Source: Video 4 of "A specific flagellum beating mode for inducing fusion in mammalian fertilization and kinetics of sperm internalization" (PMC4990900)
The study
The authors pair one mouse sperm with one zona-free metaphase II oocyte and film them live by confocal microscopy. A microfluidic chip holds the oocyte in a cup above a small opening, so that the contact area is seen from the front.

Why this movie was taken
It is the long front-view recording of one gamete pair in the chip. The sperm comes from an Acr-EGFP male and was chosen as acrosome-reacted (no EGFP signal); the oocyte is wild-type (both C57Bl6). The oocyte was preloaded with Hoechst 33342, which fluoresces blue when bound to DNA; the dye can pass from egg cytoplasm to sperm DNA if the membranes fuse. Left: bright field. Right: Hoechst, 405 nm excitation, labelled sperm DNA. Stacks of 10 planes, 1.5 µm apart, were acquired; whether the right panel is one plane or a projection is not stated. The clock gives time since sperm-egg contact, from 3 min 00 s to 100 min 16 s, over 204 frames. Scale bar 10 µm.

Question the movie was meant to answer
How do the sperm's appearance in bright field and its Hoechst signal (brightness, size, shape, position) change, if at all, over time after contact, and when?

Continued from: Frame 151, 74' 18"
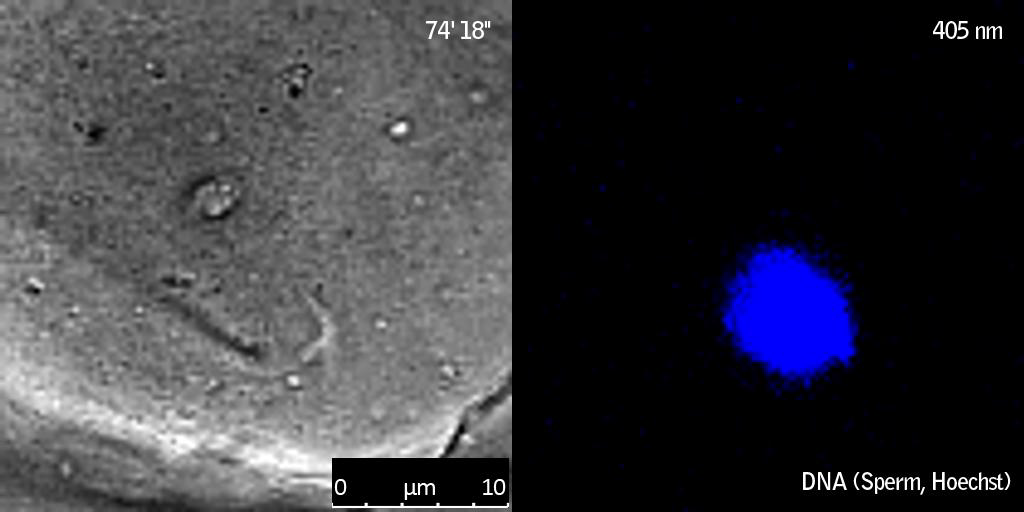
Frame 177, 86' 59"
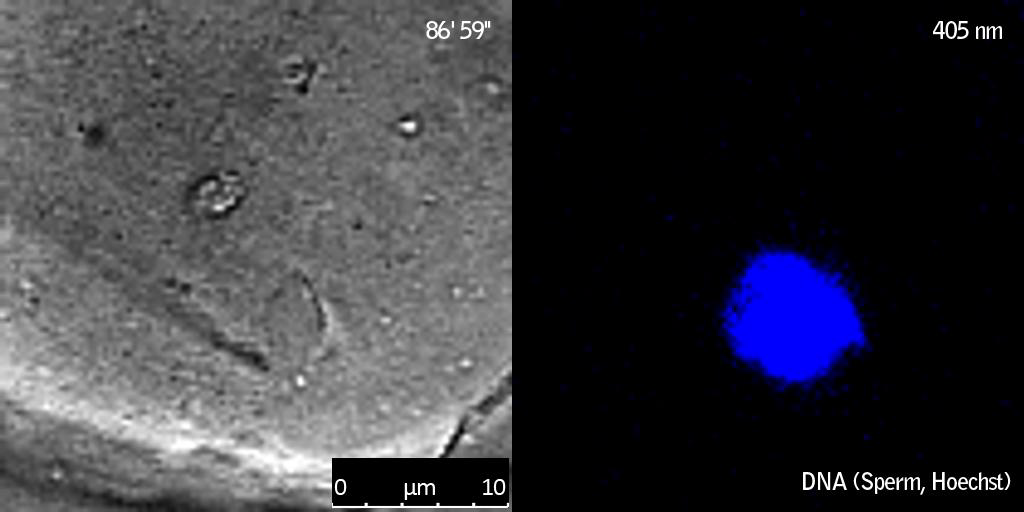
The sperm chromatin has largely stopped widening and is now changing shape. Its Hoechst-stained DNA gains only about 6% in area in nearly 13 min, almost all of it before 80 min, and becomes rounder at about 7 µm across, a clear slowing after the earlier steady growth. In mammalian eggs, decondensed sperm chromatin recondenses as histones assemble before a pronucleus forms (PMC12751476). This plateau could come just before that step, but saturated signal hides changes in density inside.

The small corner at the front sharpens gradually from about 78 min into a point with a notch beside it, and shifts nearly 1 µm. It lies just beyond the head's remnant edge, so chromatin may be spreading unevenly around a stiff remnant, although rotation could also expose it. The rear edge becomes slightly grainier, perhaps from thinner chromatin there.

The remnant edge loses its sharp bend and becomes a longer, smoother arc, and from about 85 min a faint curve opposite it, toward the midpiece, hints that the two enclose an oval; changing contrast suggests focus contributes. The midpiece's front end and nearby granules shift about half a micrometre, probably by local cytoplasmic movement or drift. The midpiece still reaches the DNA's margin, so separation is not shown.

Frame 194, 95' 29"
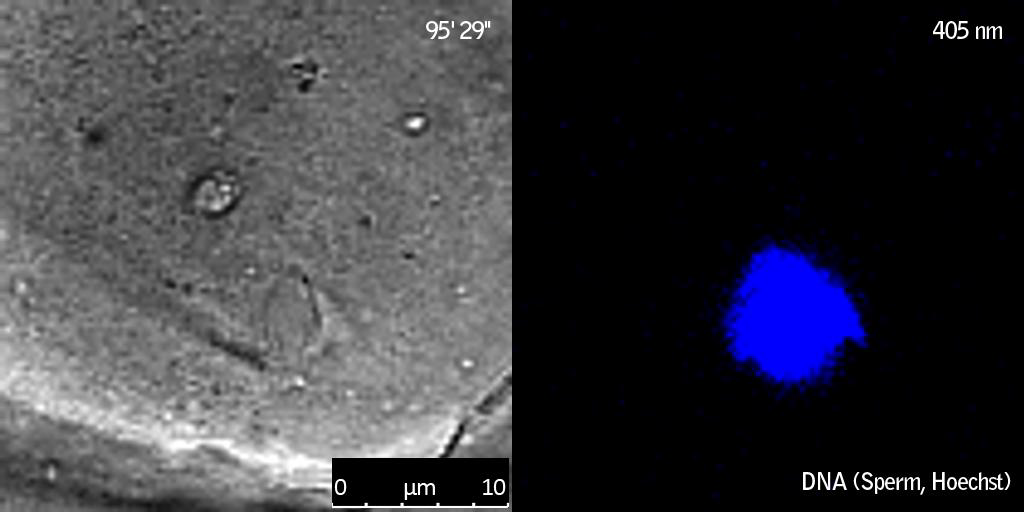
The sperm chromatin is holding its decondensed size while its outline slowly becomes more uneven. The Hoechst-stained DNA stays about 7 µm across with no sustained growth, so the plateau has lasted about 15 min. The notch beside the front point deepens gradually while the point hardly moves, and a shallower dent develops on the midpiece side from about 92 min. Local recondensation or chromatin held by a stiff remnant could produce both, though slight rotation remains possible. The rear edge looks less grainy, weakening the earlier suggestion of thinning there.

The head's remnant arc now clearly looks like one side of a faint oval, roughly 3 by 5 µm, whose other side stays visible beside the midpiece. This could be the head's remaining shell or a chromatin boundary. The DNA signal extends well beyond it, so either chromatin has spread past the shell or saturation and out-of-plane light exaggerate its width. No pronuclear envelope can be identified. The midpiece pales but its front end stays beside the DNA, so separation remains unshown.

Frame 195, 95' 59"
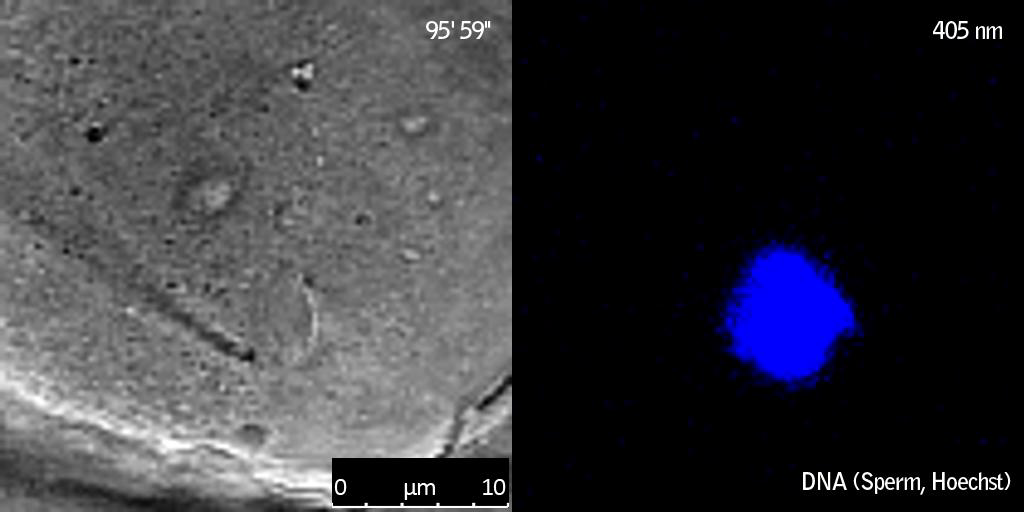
The sperm chromatin shows no clear new biological step in these 30 s, because its abrupt change of outline coincides with a change of optical section. The front point of the Hoechst-stained DNA becomes blunter and ends nearly 1 µm further back, and both the notch beside it and the dent on the midpiece side become shallower. Granules across the egg reverse or lose contrast at the same moment, so a different depth through an uneven chromatin mass explains this better than sudden retraction. The deepening notch and dent reported at 95' 29" are therefore weaker evidence for local recondensation, though the chromatin may still be irregular in depth. Its overall width hardly changes, so the decondensed plateau continues.

The front arc of the faint oval stays in place, now bright rather than dark, consistent with a real boundary, while the opposite side is harder to see. The midpiece is sharp again, and its front end still overlaps the DNA's margin despite a small gap before the oval, so head-tail separation remains unshown.

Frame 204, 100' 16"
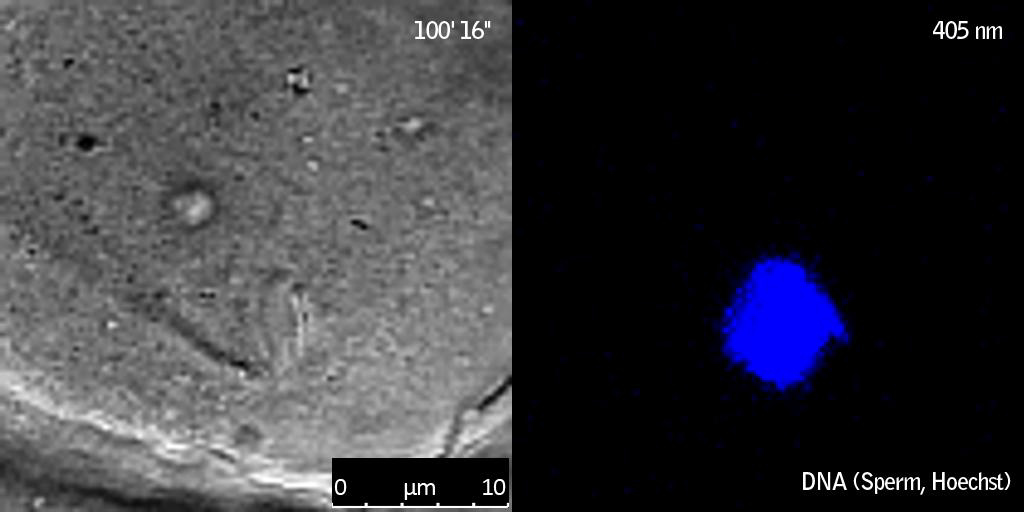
The sperm chromatin ends the recording decondensed, irregular and smaller in outline, with no identifiable pronucleus. Its Hoechst-stained area falls by about 12%, from roughly 37 to 33 µm², mostly after 97' 59", leaving it 6 to 7 µm across. The loss is similar at dim and bright levels of the signal. Early recondensation, the step expected before a pronucleus forms, would do this, but the nucleus turning or a new optical section would look the same. The point and its notch sharpen again from about 97 min, so the blunting at 95' 59" was not a lasting retraction and the mass is probably uneven in depth.

After about 98 min the DNA shifts roughly half a micrometre toward the rim of the chip opening and rearward, while the rim itself stays still. The large granule cluster moves over 1 µm and other granules less, so local cytoplasmic flow probably contributes. Granules change contrast at the same time, so a focal change probably contributes too, and may explain why the front arc splits into several lines.

The midpiece's front end moves nearly 1 µm toward the oval, narrowing the gap. Head-tail separation therefore remains unshown, even after more than an hour of chromatin loosening.

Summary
A mouse sperm that fuses with an egg exposes its protamine-packed nucleus to egg cytoplasm. Egg factors are known to reduce protamine disulfides and replace protamines with histones, so the chromatin swells. Here the sperm starts nearly still, with a compact, hooked head and only a faint Hoechst signal at 3' 00". Dye clearly climbs from about 5 min, probably through a fusion pore, and stains the rear and middle of the nucleus strongly by 18 to 20 min, while the hook stays faint. The stained area grows slowly from about 10 µm² (22' 47") to 15 µm² (44' 05"), then quickens at about 54 min and absorbs the hook into a broad mass of 36 µm², about 7 µm across, by 69' 48". This probably reports decondensation. Growth slows after 70 min and ends near 80 min at about 41 µm². The outline becomes irregular, with a point and notch from about 78 min, and the area drops to 33 µm² by 100' 16". The head edge shrinks to a faint remnant, the midpiece remains close to the DNA, and no pronucleus is identifiable.

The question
The movie answers this partly. Hoechst brightness rises clearly between about 5 and 20 min, then looks saturated. The signal changes from a tapered patch (13' 37") to a compact oval with a separate hook spot (36' 58", 44' 05"), then a broad mass (74' 18") that ends notched and smaller (100' 16"). The DNA shifts by 4 to 5 µm, nearly all before 45 min; the rim of the chip opening stays fixed, so the cells themselves move. In bright field, the sharp hooked head becomes a faint, changing arc, while the midpiece shortens in view and pales but persists. In zona-intact mouse eggs the head is fully engulfed about 24 min after fusion (PMC12894720), which would be near 30 min here, but focal shifts make engulfment timing uncertain. Saturation obscures late brightness and density, and fusion is inferred from dye entry without a separate membrane-fusion marker. A non-fertilizing pair in the same study shows no head-shaped signal up to 9 min, which makes simple leakage less likely.

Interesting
First, fast chromatin spreading begins roughly 50 min after dye entry, following slow enlargement. Disulfide reduction or protamine removal may limit the rate. I am confident that spreading quickens late, but not of its cause, and early growth may partly be dye at a saturated edge. Unsaturated imaging with a fluorescent histone and altered egg glutathione would test this.

Second, the hook stains weakly and remains distinct until about 63 min. Much of the murid hook is perforatorium, a protein shell around and beyond the nuclear tip (PMC8347300), so it may hold little DNA; it could also be less accessible or more resistant to unpacking. I am confident in the uneven signal, less so in lagging decondensation. Three-dimensional imaging, and Hoechst staining of permeabilised sperm, would separate thickness from access.

Third, an edge persists within the outline of the swollen DNA, and a point and notch form near it. A perinuclear theca remnant might restrain chromatin, though this is a guess with low confidence, because rotation or focus could contribute. Labelling theca proteins together with DNA, followed by correlative electron microscopy, would show whether they meet there.

